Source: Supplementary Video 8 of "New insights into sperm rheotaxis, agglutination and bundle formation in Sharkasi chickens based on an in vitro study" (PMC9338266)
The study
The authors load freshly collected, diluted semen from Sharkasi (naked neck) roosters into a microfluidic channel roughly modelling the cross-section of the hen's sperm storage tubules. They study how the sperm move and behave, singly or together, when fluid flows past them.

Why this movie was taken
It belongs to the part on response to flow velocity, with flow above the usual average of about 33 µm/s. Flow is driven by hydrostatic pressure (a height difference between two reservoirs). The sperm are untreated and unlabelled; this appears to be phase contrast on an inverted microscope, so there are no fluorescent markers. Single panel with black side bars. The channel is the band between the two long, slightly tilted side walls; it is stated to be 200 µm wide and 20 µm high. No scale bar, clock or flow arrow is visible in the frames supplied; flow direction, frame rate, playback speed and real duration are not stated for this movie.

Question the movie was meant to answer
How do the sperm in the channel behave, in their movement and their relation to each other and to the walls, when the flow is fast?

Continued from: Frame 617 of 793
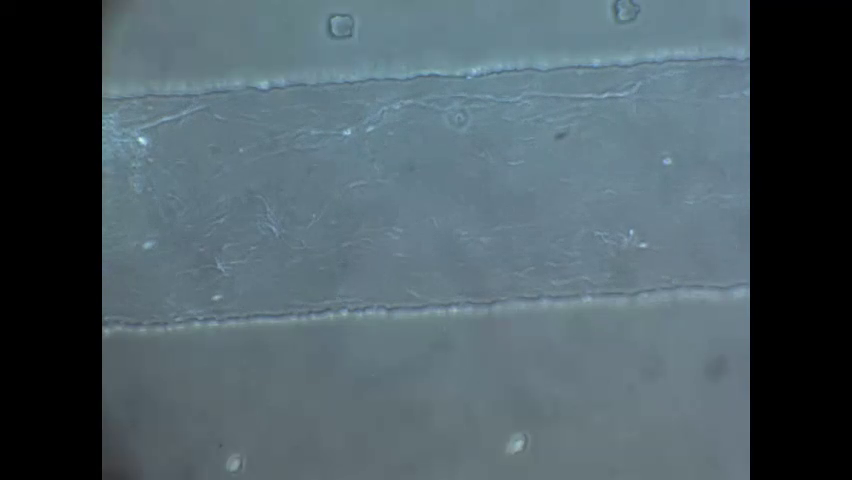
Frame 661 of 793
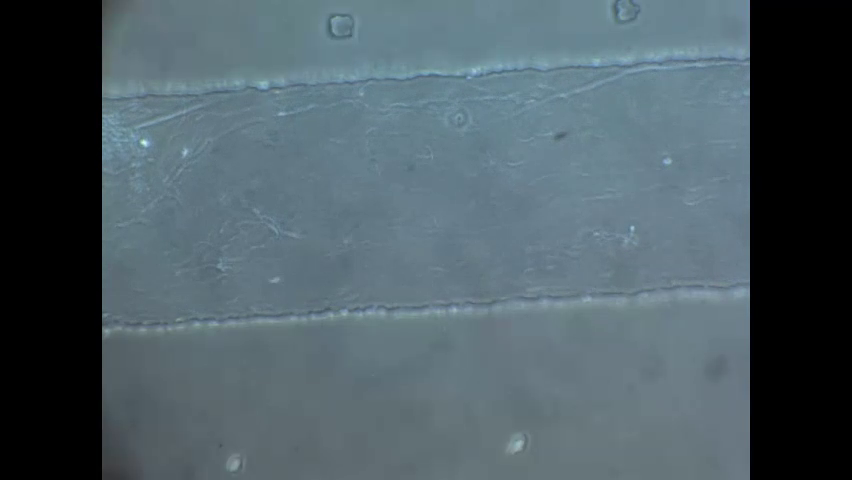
The wall-side bundle finally loses its grip downstream, while sperm upstream form a new wall strand. The bright body that had slipped only slowly to frame 617 is carried about 140 µm downstream: it moves at roughly 5 µm per frame between frames 624 and 639, then slows to about 2. A free body in the lower lumen travels at 5–6 µm per frame early and up to 13 by the end, so weaker flow does not explain that slowing. Entangled flagella, surface contact or upstream swimming could. The second bright body follows more slowly, slipping about 80 µm, and a third, nearer the ring, stays put until about frame 641 and then slips only about 35 µm. The bundle is therefore stretched into separate, thinner pieces, while its forked upstream end keeps its place.

By frames 654–661 the released end has splayed into oblique threads beside the tethered body, perhaps catching or deflected there. Upstream of the ring, threads consolidate from about frame 632 into a smooth strand of about 200 µm slanting from the upper wall, probably several sperm drawn straight by drag. The tuft shifts in place, and both clumps and the tethered body hold.

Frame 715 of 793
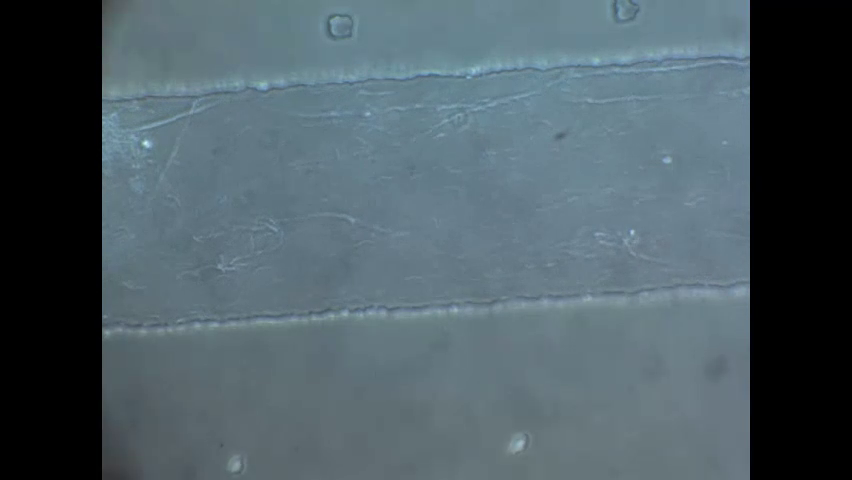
The wall-side bundle re-forms with sperm joining from upstream, so its loss of grip at frame 661 was not final. The released bright body speeds up from about 1 to 4–5 µm per frame and leaves the area after frame 688, passing obliquely toward the lower wall, probably steered around the mass at the tethered body. The third bright body, the one nearest the ring, instead stays within about 20 µm while strands from the ring region join it. By frames 688–697 they bow between body and wall, then straighten into a broken line of over 200 µm, continuing upstream toward the wall strand. Entanglement, adhesion or upstream swimming could hold it.

A mid-lumen strand of about 150 µm, probably several sperm, drifts downstream at roughly 4 µm per frame, nearly stalls at the rooted tuft by frame 706, then arches. Snagging with its upstream part still advancing would explain this, as could beating or weaker flow; no clear tracer decides.

Beside the tethered body, splayed threads thin to one steep thread hanging from the taut strand. Both clumps and the tethered body hold.

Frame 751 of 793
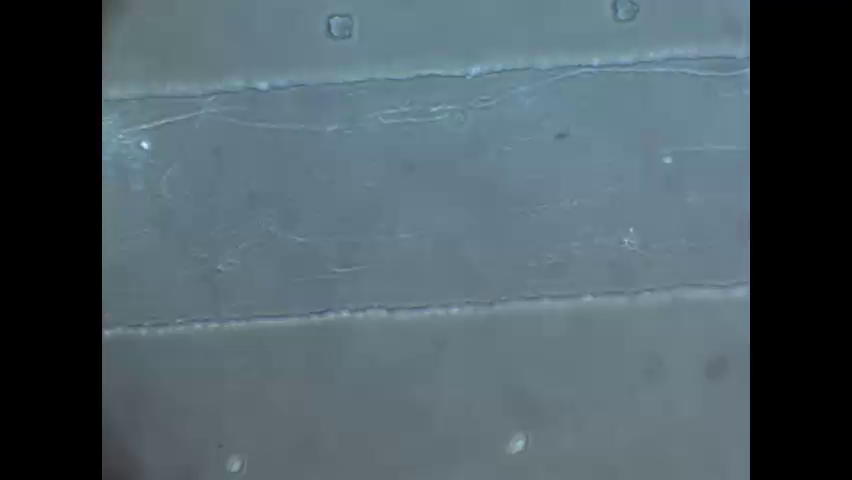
Sperm near the upper wall are linking into one long, loosely joined chain that resists the flow but stretches and slips. The bundle's downstream end reaches the root of the taut strand by about frame 727 and appears to touch it from 745. Its lagging bright body slips only about 30 µm over the interval. Upstream, the separate strand below the wall is lost or merges, leaving a smooth wall strand that runs into the ring region. By frame 751 a broken line of over 500 µm, several sperm lengths, follows the wall to the tethered body; crossed flagella or weak adhesion probably link its parts.

The arched mid-lumen strand is turned across the channel: from about frame 717 its upstream part swings toward the lower wall, and at frames 727–735 a thread, probably the same one, stands broadside against the tuft's upstream edge before it is lost by 737. The rooted sperm can thus catch drifting ones, but only briefly. Another long strand then drifts down the lower mid-lumen at about 6–7 µm per frame and nears the tuft. The loop opens, then shortens.

Both clumps and the tethered body hold. The steep thread beside the tethered body has largely vanished at 751, but compression smoothing there makes its loss uncertain.

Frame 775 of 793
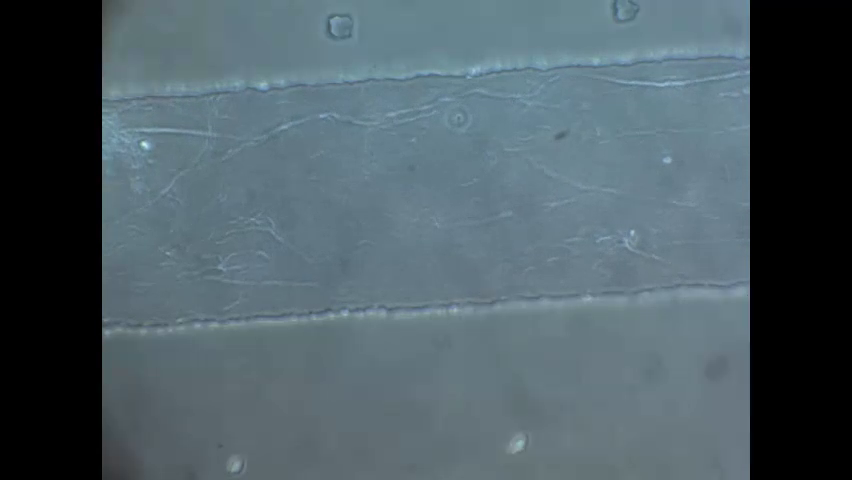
The long wall-side chain breaks at its weak links, and its pieces slacken and swing into the lumen. Its downstream end still reaches the root of the taut strand at frame 759, but a gap has opened by 763. The chain then bows into a wave, its tip dipping away from the wall, and by 775 another gap separates it from the wall strand upstream. Weaker flow would relax the pieces, as would lost contacts or swimming.

The taut strand also leaves the wall: its upstream end swings about 25 µm into the lumen while the bright body stays put. This corrects my earlier tether reading: the body is probably held by the mass around it or by the channel surface, not by that strand.

The steep thread is clear again from 755, so its loss was compression. It then bends and frays. Beside the rooted tuft, whose loops reshape in place, a thread about one sperm long drifts downstream, slowing from about 5 to 3 µm per frame. Both clumps hold.

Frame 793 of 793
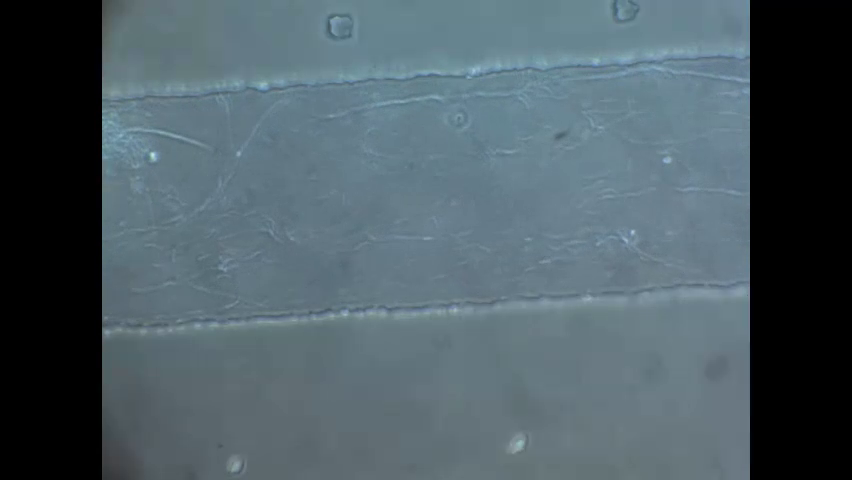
The wall-side chain splits into two pieces that respond differently, so its links still fail while sperm keep regrouping. The downstream piece tears away between frames 781 and 787 and swings steeply across the upper lumen. Its upstream end moves to the wall and nearly stops there, probably adhering or swimming in slow fluid, while a bright body on it slips downstream at about 3 µm per frame and its trailing part frays. Behind it, the sperm near the ring straighten, and their tip advances about 4–5 µm per frame; by 793 they nearly join the wall strand, which now lies against the wall. Their forked upstream end keeps its place, so the chain fails at its links and not at that root.

The tethered body shifts about 12 µm upstream and into the lumen, and its strand bows more. Slackening or redirected flow could explain this; no free body gives the speed. The tuft and both clumps hold.

Over the whole movie, fast flow carries off loose sperm, bundles resist for a time, and a few fixed sites hold sperm to the end. How much swimming contributes remains unresolved.

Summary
Rooster sperm in this shallow channel face drag along its length, while fluid near surfaces moves more slowly. Flow runs toward the left end: free bodies pass that way at about 4–20 µm per frame, and it seems to fluctuate. From frames 21–45 it strips away loosely held groups, while two compact clumps and a few rooted threads persist throughout. Near the upper wall, strands end again and again at one frayed point about 60 µm upstream of the ring, from about frame 65 to the end, so some sperm are probably stuck there and others trail from them. A network at frame 147 breaks up by 247. From about frame 316 a bundle of nearly 300 µm holds there to about frame 513. A second bundle forms by 513, bows at 526–533 and meets the first at 541–549. The joined strand breaks, re-forms and slips through frame 617, loses its downstream part by 661, then recruits sperm from upstream. By frame 751 a broken chain of over 500 µm follows the wall; it splits again during 763–793. Sharkasi sperm are known to form motile, thread-like bundles that stick to walls (PMC9640612), which these strands resemble.

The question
The movie answers partly. In fast flow most sperm lie along the channel and loose ones are carried downstream (frames 21–45, 165–195), while others join into long, shifting bundles, mainly near one side wall (333–513). These slip, break and reconnect (541–617, 751–793), so most of their length is held only for a time, whereas the upstream root, the tuft and the clumps stay. Passing strands are sometimes caught on these fixed sites (369–381, 706–735). Contact with other sperm alone does not prevent washout: a bundle of about 150 µm is swept out by frame 485. The movie does not show whether sperm hold by active upstream swimming. Heads and beats are unresolved, no sperm could be followed making sustained upstream progress, and without flow speed, frame rate or a slow-flow comparison, no effect can be assigned to velocity.

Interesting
First, broken bundles reconnect (frames 549–571, 575–592, 688–697). Reversible adhesion or flagellar entanglement could keep sperm together without permanent agglutination. I am fairly sure of the reconnection, unsure of its cause. Differently labelled sperm, immotile controls and treatments that disrupt surface adhesion would separate these.

Second, long bundles favour the upper wall, whereas threads line the lower wall only briefly (frame 247). The preference is clear here, but probably reflects the one fixed root upstream of the ring as much as a choice of wall; a rough wall, the mass downstream or uneven flow could add to it. Reversing the flow, repeating in clean channels and mapping velocity with beads would test this.

Third, bundles bow into long waves (frames 526–533, 763–775), and one bend travels about 150 µm downstream (533–545). Loose threads in mid-lumen drift at only about 2–3 µm per frame around both episodes, which favours passive buckling as drag eases over collective beating, with low to moderate confidence. High-speed imaging with beads, comparing motile and immobilised bundles, would decide.

